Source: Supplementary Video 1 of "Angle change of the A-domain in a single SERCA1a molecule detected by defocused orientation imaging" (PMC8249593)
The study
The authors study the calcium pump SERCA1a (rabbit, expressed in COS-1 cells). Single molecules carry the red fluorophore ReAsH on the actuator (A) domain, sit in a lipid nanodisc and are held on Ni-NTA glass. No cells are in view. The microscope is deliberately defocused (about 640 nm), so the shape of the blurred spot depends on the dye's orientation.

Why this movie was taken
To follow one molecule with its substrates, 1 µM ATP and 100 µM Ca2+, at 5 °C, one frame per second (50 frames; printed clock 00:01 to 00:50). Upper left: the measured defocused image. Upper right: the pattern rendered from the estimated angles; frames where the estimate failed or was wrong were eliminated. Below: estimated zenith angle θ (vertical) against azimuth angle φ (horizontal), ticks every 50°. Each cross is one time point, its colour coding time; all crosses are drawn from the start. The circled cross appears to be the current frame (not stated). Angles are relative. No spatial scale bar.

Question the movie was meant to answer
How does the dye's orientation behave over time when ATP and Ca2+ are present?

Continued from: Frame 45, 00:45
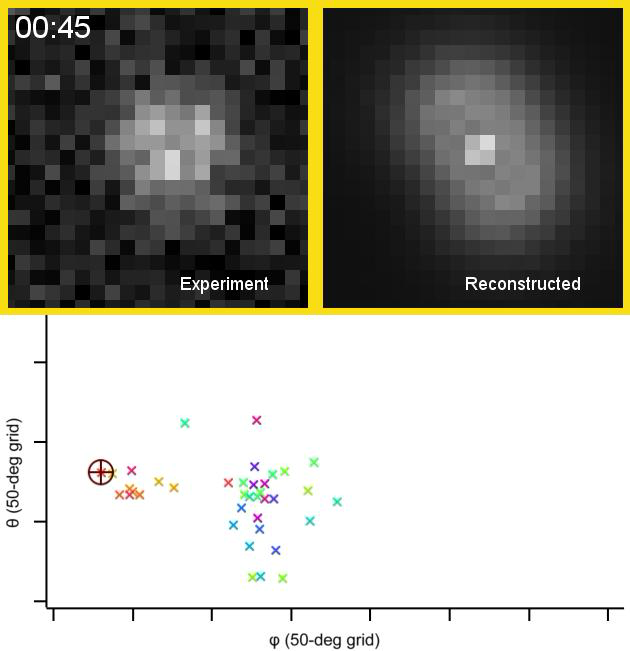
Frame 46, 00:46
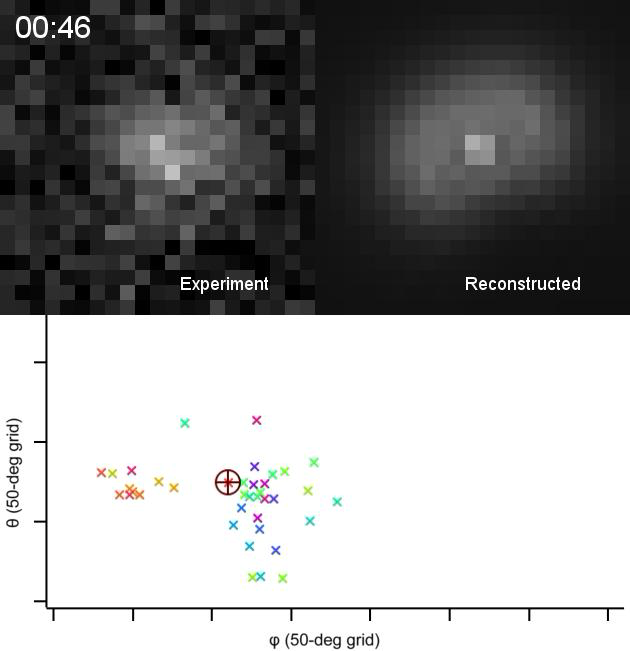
The A domain may have swung back to the edge of its first orientation range, after about nine seconds in the second. Between 00:45 and 00:46 the dye's φ reverses by about 80° within one frame, landing roughly 20° short of the first group's centre, while θ changes by only about 6°. The measured pattern shifts only slightly in that direction, no farther than it did at 00:40 when the estimate stayed in the second group. ReAsH dims by about a fifth but remains well above its usual level in the first orientation. Both make a complete return doubtful.

If the return is real and the outward swing was E1P to E2P, the pump may now have lost its phosphate and passed from E2 back to E1, where Ca2+ rebinds and the A domain rotates back. Reversal from E2P to E1P without hydrolysis would look similar, although a related bacterial Ca2+ pump shows no such reversal once Ca2+ is released [PMC11977196]. I cannot call this a completed cycle. The authors' border disappears now, so their marked phase ends as φ changes. Unvisited crosses with similar time codes lie at both azimuths, so the return may be brief.

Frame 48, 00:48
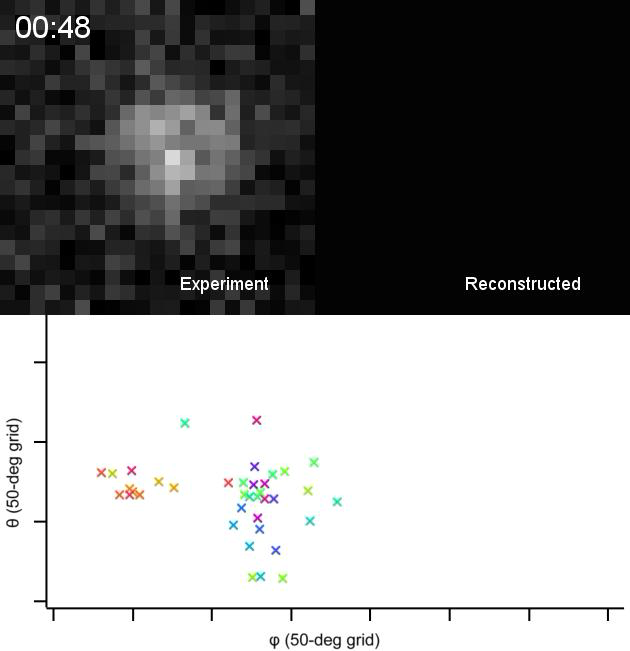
The A domain appears to be back in its second orientation by 00:47, so the 00:46 return was either very brief or a misfit. φ moves about 60° away from the first group into the densest part of the second, while θ falls by only about 8°. The measured pattern changes much less than the turned reconstruction, which makes me trust 00:46 less.

A true return and second swing would need ATP binding, phosphorylation and E1P to E2P within about a second, after a first dwell of more than 30 s. That is possible by chance, but at 1 µM ATP and 5 °C a misfit or wobble seems likelier. The border stays absent although φ is back, so it marks one continuous stretch chosen by the authors and not every second-orientation frame.

At 00:48 the orientation is undetermined although ReAsH is as bright as during the long second-orientation dwell, so photon shortage or bleaching does not explain the gap. Motion during the exposure or an ambiguous fit could, leaving the pump's state open.

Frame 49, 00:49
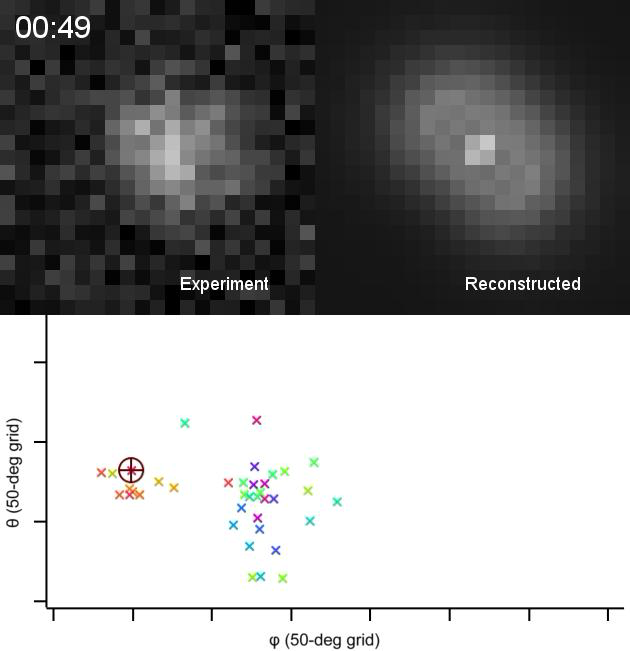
The A domain appears to remain in its second orientation. At 00:49 the dye's φ is almost identical to its 00:47 value on the far side of the unresolved second, and θ is about 15° higher, close to the 00:37 and 00:45 estimates. That tilt revisits angles already seen in this group, so wobble or fitting error suffices. The measured pattern, noisy but densest at its centre, broadly matches the elongated reconstruction and resembles the unfitted 00:48 pattern, which weakly argues against a large swing during the gap.

Since 00:37, every accepted estimate except 00:46 has fallen in this orientation, so that return now looks more like a misfit or a brief reversal than the end of the dwell. If the 00:37 swing was E1P to E2P, the pump may still be in an E2-like state, with dephosphorylation or the return to E1 slowed at 5 °C. No sustained return, and so no completed cycle, has been shown.

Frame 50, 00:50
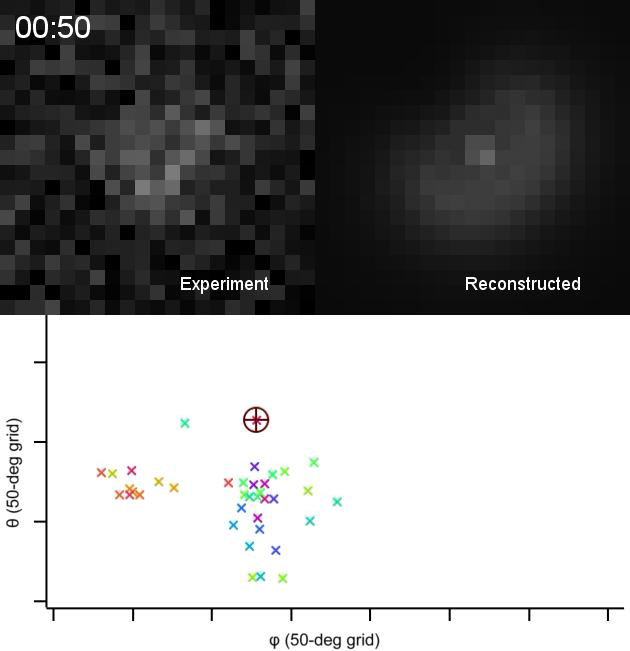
The A domain may have swung back toward its first orientation in the last recorded second, after about 13 s spent mostly in the second. At 00:50 the dye's φ reverses by about 80°, to the first group's centre. Unlike at 00:46, the measured pattern turns more clearly: its brightest pixels now run along the other diagonal, as in the reconstruction. ReAsH also drops to about half its 00:49 brightness, to a level usual in the first orientation. Together these make a real reorientation more credible here, although a chance dimming alone could produce a bad fit.

The conformation is not simply restored, because θ also rises by about 30°, placing this estimate well above the rest of the first group. With so few photons, fitting error or domain wobble could explain that offset.

If the 00:37 swing was E1P to E2P, dephosphorylation and return to E1 would fit; reversal to E1P would look similar. Because the record ends here, a lasting return cannot be tested. The movie supports two preferred orientations with one sustained switch, but not a completed cycle or proof of Ca2+ transport.

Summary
SERCA1a uses ATP to move Ca2+ across the membrane, and its A domain links phosphorylation in the cytoplasmic headpiece to the transmembrane Ca2+ sites. Structures show this domain rotating roughly 90° from E1P to E2P [PMC8501872] and tilting less when ATP binds Ca2+-loaded E1. Here ReAsH reports that domain in one molecule. From 00:02 to 00:12 it kept one azimuth while θ wavered; a neighbouring emitter contaminated the pattern until 00:07. From 00:14 to 00:20, which the authors enclosed in a border, accepted θ averaged about 25° lower, but the averaged measured pattern is not distinguishable from the rest of the first orientation. From 00:22 to 00:35 the first azimuth recurred amid large, mostly dim outliers and two likely misfits. After a dim second at 00:36, φ swung about 90° by 00:37 and stayed there through 00:45, most of it within a second, different border. ReAsH became nearly twice as bright as before. Apparent reversals followed at 00:46 and 00:50, with the second orientation in accepted estimates between them.

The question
The movie answers this partly. With ATP and Ca2+ present, the dye does not rotate steadily: it dwells for seconds near preferred orientations, and its one sustained switch took no more than about two seconds. The clearest evidence is the azimuthal swing between the first orientation (best seen at 00:23 and 00:26) and the second (00:37 to 00:45). The measured pattern turns and brightens with it, so it does not rest on the fit alone. The smaller tilt at 00:14 to 00:20 is in the estimates but not clearly in the images. Of the returns, 00:46 is weakly supported; 00:50 turns and dims as a return would, but ends the record. Assigning the tilt to ATP binding and the swing to E1P to E2P is plausible from structures, but orientation alone cannot prove it. One molecule without a no-ATP control cannot exclude nanodisc motion. The companion recordings, at 100 µM ATP, are not such a control.

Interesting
1. The low-θ phase (00:14 to 00:20) might be an ATP-bound headpiece preceding the large swing. My confidence is low: the measured pattern favours little tilt, θ later recovers, and solution work finds the Ca2+-bound headpiece compact even without ATP [PMC3394785, PMC3203174]. Test: compare Ca2+ alone with Ca2+ plus AMPPCP, then vary ATP and see whether the wait before the tilt shortens.

2. ReAsH is brighter and steadier in the second orientation. The dye may be better excited there, or docking of the A domain may change its surroundings. Confidence is high for the brightening and low for its cause. The narrower θ scatter there does not show a stiffer domain, because similarly bright, well-fitted frames of the first orientation scatter about as little. Test: compare brightness and scatter at matched photon counts in a BeF-stabilised E2P analogue and in Ca2+-bound E1, rotating the excitation polarisation.

3. The reversals at 00:46 and 00:50 could be E2P returning briefly to E1P, or hydrolysis followed by E1. In a related bacterial Ca2+ pump, E2P showed no reversal after Ca2+ release [PMC11977196], which would favour hydrolysis if the returns are real. Confidence is low. Test: image faster, and use a dephosphorylation-deficient TGES-loop mutant; reversals that persist would not require hydrolysis.

